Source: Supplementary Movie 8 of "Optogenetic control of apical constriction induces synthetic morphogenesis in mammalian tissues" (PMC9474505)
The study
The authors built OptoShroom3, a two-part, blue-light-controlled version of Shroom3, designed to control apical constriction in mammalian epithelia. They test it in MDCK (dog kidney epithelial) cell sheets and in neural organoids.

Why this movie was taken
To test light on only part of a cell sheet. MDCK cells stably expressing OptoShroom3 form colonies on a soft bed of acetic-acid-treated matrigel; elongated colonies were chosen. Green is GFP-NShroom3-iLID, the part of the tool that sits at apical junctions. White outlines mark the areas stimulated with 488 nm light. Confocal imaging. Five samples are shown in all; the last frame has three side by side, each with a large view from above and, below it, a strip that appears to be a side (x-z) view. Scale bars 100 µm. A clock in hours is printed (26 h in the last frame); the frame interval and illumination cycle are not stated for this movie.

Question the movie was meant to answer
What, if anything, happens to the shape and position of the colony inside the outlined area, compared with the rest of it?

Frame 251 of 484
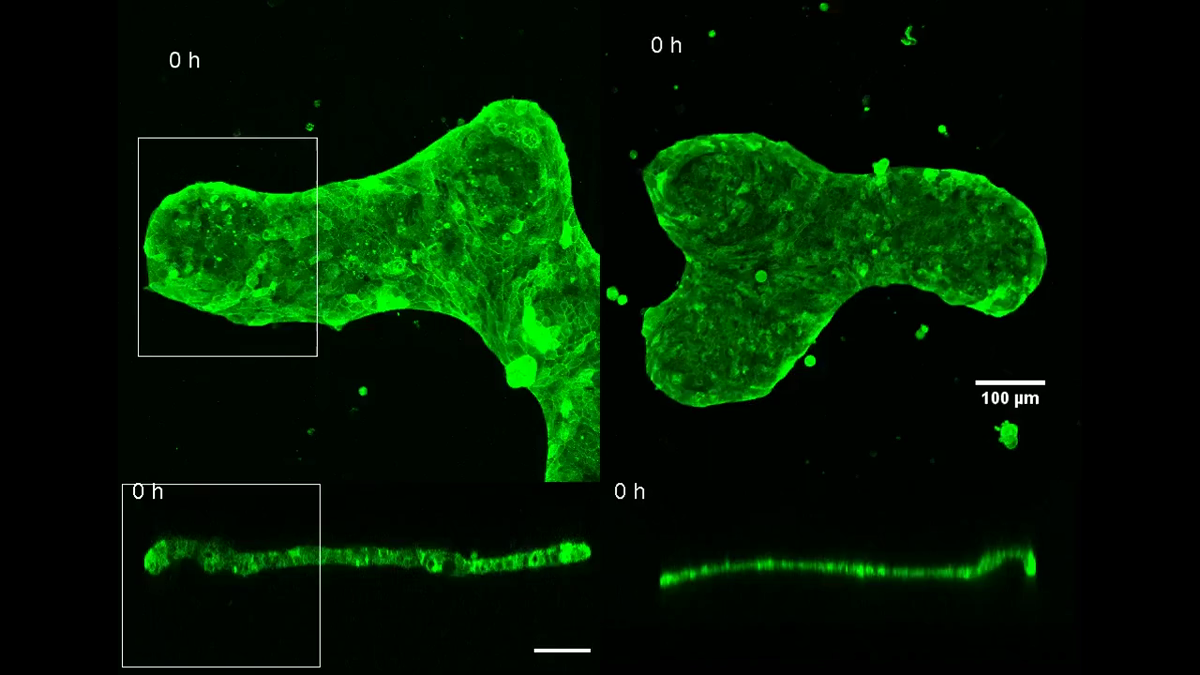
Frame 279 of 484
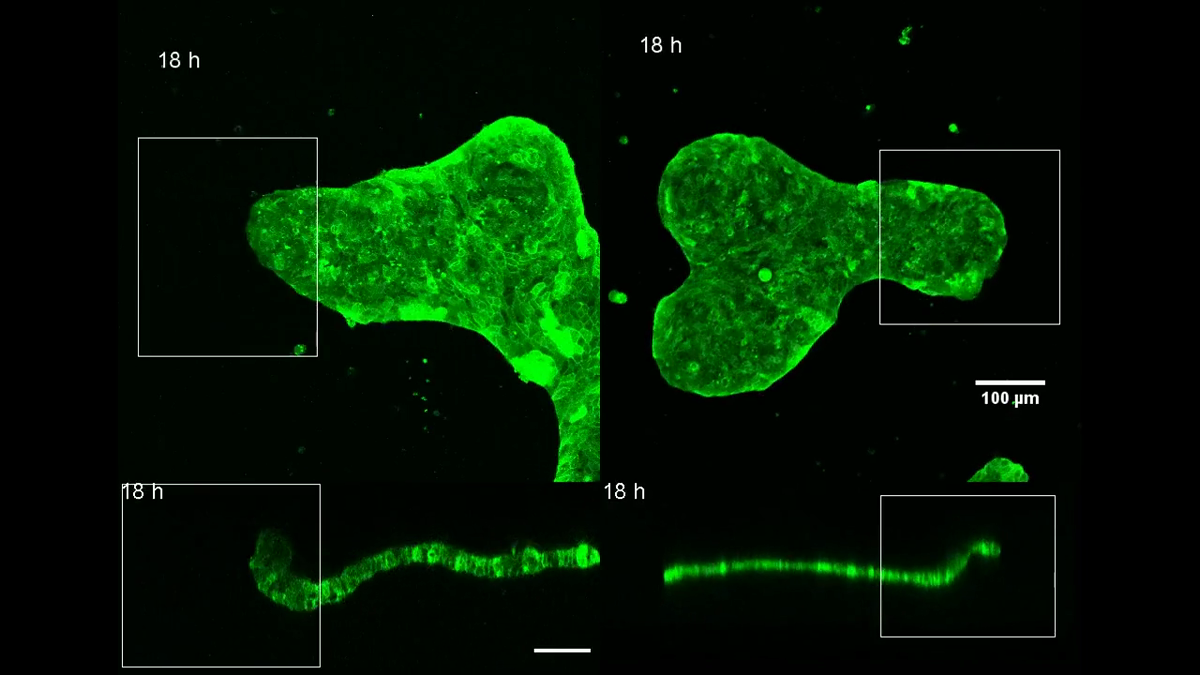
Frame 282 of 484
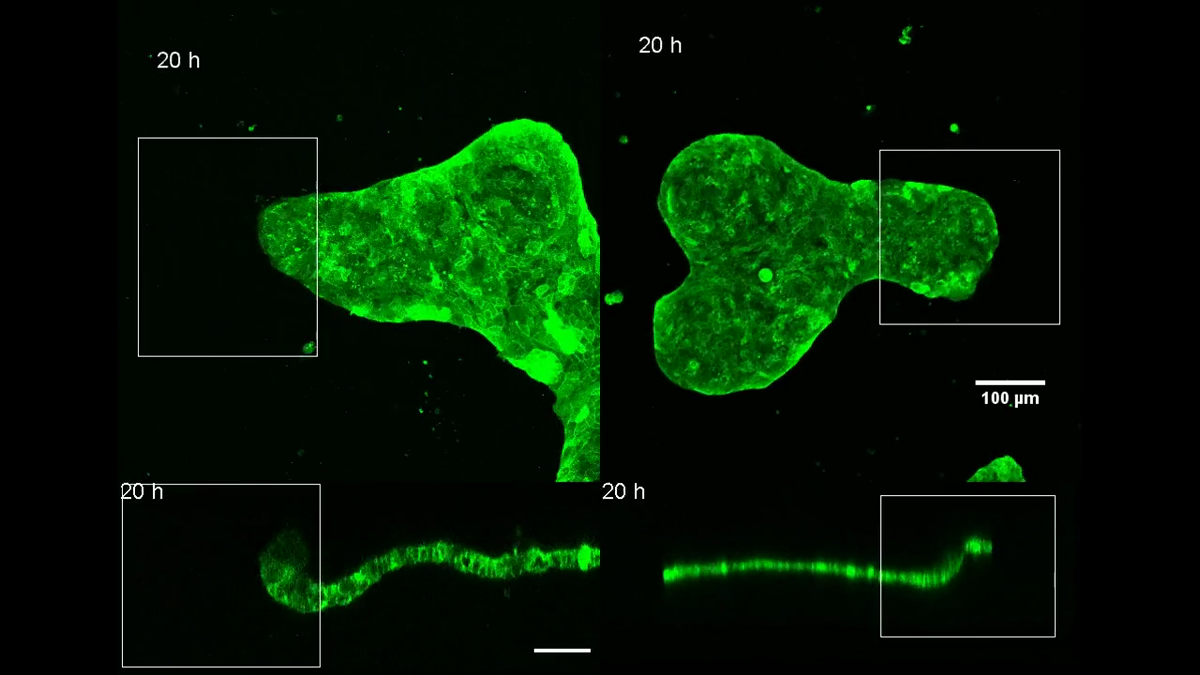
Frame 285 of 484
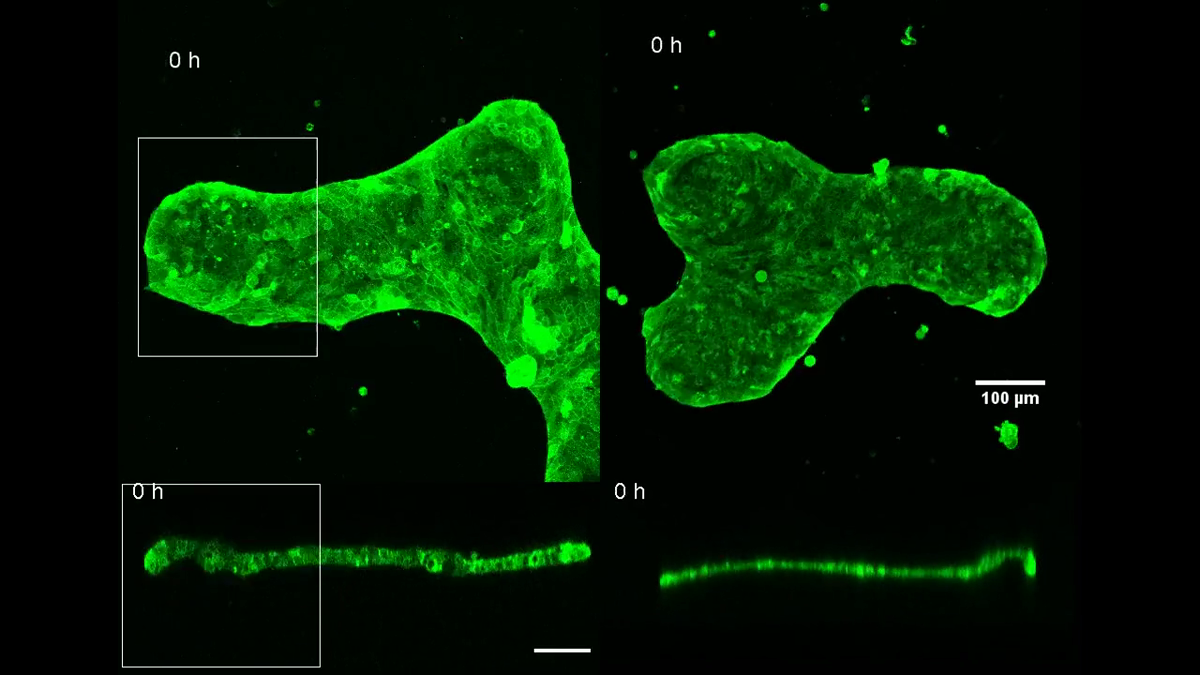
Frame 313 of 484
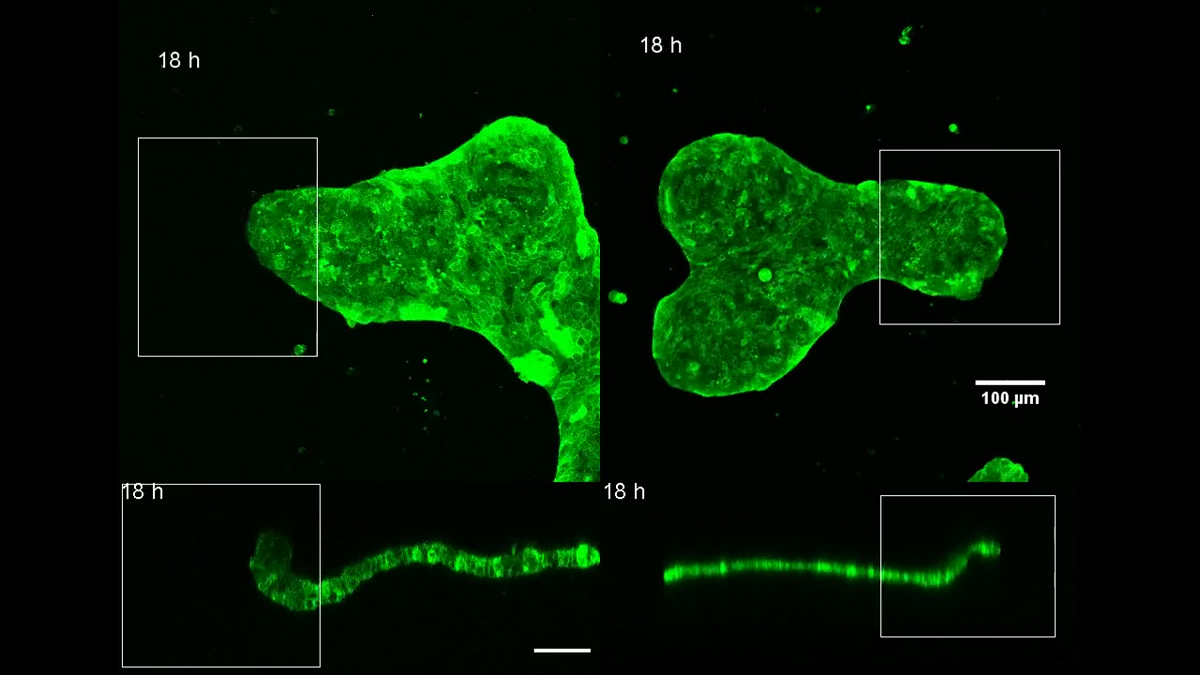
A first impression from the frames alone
Bending extends past the light as a damped up-down-up profile (hook, deep dip, slight hump, shallow trough). Seen: by 16-20 h the edge hooks up, the sheet behind it sinks well below its starting level, and the unlit stretch undulates with much smaller height changes before levelling. The dip has begun by 8 h, before the hook opens. Established: a bending moment at the end of a sheet on a compliant bed can give a decaying oscillation. Inference: the lit patch may bend the whole sheet as a beam on a soft foundation, so unlit cells are curved without activating themselves. That would set a mechanical length over which local optogenetic bending spreads.

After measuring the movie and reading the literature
Lit sheet edge sinks; rippled profile mostly pre-existing
In one of five kidney-cell sheets curled at one end by light, the hinge sank about 30 µm and the nearest unlit tissue tilted with it, but the ripple beyond was largely there before the light and its only new part, a late rise of about 4 µm, could be spontaneous, so a damped elastic wave is not shown.

Said first: the decisive tests (beads, a cut at the outline, a stiffness series, a matched unlit elongated colony) are not in this paper's movies, and the full pattern appears in 1 of 5 locally lit colonies.

A flat kidney-cell sheet lies on soft matrigel and one end is lit so its cells constrict apically. The first reader saw the end hook up, the sheet behind sink and the unlit part ripple, and proposed a beam on a soft bed.

The hook and dip are real. The midline falls 35 px between 0 and 20 h, 14 px of it by 8 h. The supplementary figure of this colony gives the bar as 50 µm, so the dip is about 31 µm.

Following tissue rather than fixed positions changes the rest. The tip retracts; by optical flow, tissue at the outline ends about 53 px past it. Block matching agrees in the unlit half but scatters at the outline. On the flow, the dip stays on originally lit tissue, where a shallow low existed at 0 h, and only about 30 px (27 µm) of initially unlit tissue is lowered.

The far trough is present at 0 h at the same depth. The crest also pre-exists. It gains roughly 3-5 px after about 14 h: midline 4.1, top edge 5.4, bottom edge 3.0 at 20 h, against 2 px early excursions. Half of the apparent lab-frame rise could be inward transport.

A linear beam would keep hump and dip in constant ratio; it climbs from 0.01 to 0.16. The beam curve does beat an exponential and a sigmoid, which counts for it, but its misfit grows. A nonlinear or plastic version is not excluded.

My preferred account, partly inferred, is a retracting fold that sinks into yielding gel and tilts and shortens (16%) its unlit neighbour. The paper reports gel deformation and breakage in whole-colony folding. Cause and passivity are untested here. The late hump may be spontaneous: unlit and light-dead mutant colonies also arch or undulate, several increasingly.

None of the other four lit colonies shows the hump. The second has a dip inside its box and unlit change within about 2.4 px; three are too coarse. Movies 6 and 7 light whole colonies.

The paper pictures this profile without discussing bending beyond the light, and concave folds flanked by convex ones are a recognised class. Interest is low.

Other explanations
1) Sheet as elastic beam on a soft foundation (first reader), about 0.10. For: in the lab frame a beam form beats a plain exponential (20 h rms 2.64 vs 5.00 px) and sigmoid (3.19) at every time fitted. Against: a linear beam keeps the hump/dip ratio fixed (successive extremes about e^-pi = 0.043), but it rises 0.01 (12 h) to 0.16 (20 h); the misfit grows 0.99->2.64 px, and a freer damped cosine fits better (1.32); the second trough pre-exists. A nonlinear or plastic beam is not excluded.
2) Hump is starting shape, inward transport and spontaneous doming, about 0.25. For: crest and trough at 0 h; transport gives up to 4.5 of 9.1 px; SI Fig. 10 shows arched or undulating unlit and light-dead C450V colonies, several growing more convex over 24 h; the Movie 6 unlit control also domes. Against: late onset during retraction and a 2.6-5.3 px rise over far tissue.
3) Unlit tissue weakly activated by scattered light or 488 nm imaging, about 0.07 as main cause. For: the paper offers light diffusion for weak activation of neighbours. Against: activation should curve tissue concave-up; the hump is convex.
4) Drift, focus or slice shift, about 0.03. Far midline is steady within about 3 px, but slice position cannot be checked.

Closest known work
Nearest: PMC9474505 (source, opened), which pictures the same colony and profile. Left as new: only the tissue-frame measurement that nearby unlit tissue is lowered and shortened and a crest rises late, in 1 colony. PMC9742543 (passages opened): review of 'reverse curves', concave folds flanked by convex ones, active or passive; same shape class, in organs, no light or gel test. PMC4149355 (passages opened): MDCK sheets fold from the periphery in collagen and a model needs a soft substrate; overlay trigger, no patterned activation. PMC9844985 (passages opened): theory of a patterned active bending moment folding at the active boundary; closed shell, no gel bed. PMC6006163 (opening only): local optogenetic Rho folding in fly embryos. PMC8904586 (opening only): beam-on-elastic-foundation theory for non-living bilayers.

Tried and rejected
Damped-wave fit as proof: rejected, since the trough pre-exists and the hump/dip ratio is not constant. Second colony: its dip is inside the box (to -6.5 px), while unlit tissue at x 700-870 changes only -2.4 to +1.9 px, in the lab frame, no distinct hump; its far free edge rises about 5 px. That 2 px is also a noise floor close to the hump. Trio: first trace wrongly caught the top view and was discarded; the retrace shows mostly uniform offsets (colony 3 unlit -6.1 to +0.3 px) and is too coarse to exclude a small hump. Movie 6 unlit control: whole-colony sinking by 10-20 px over 24 h with doming, no hook. Movie 7: gel visibly deforms but the whole colony is lit. Block matching at and inside the outline: scattered, so it neither confirms nor refutes the flow there.

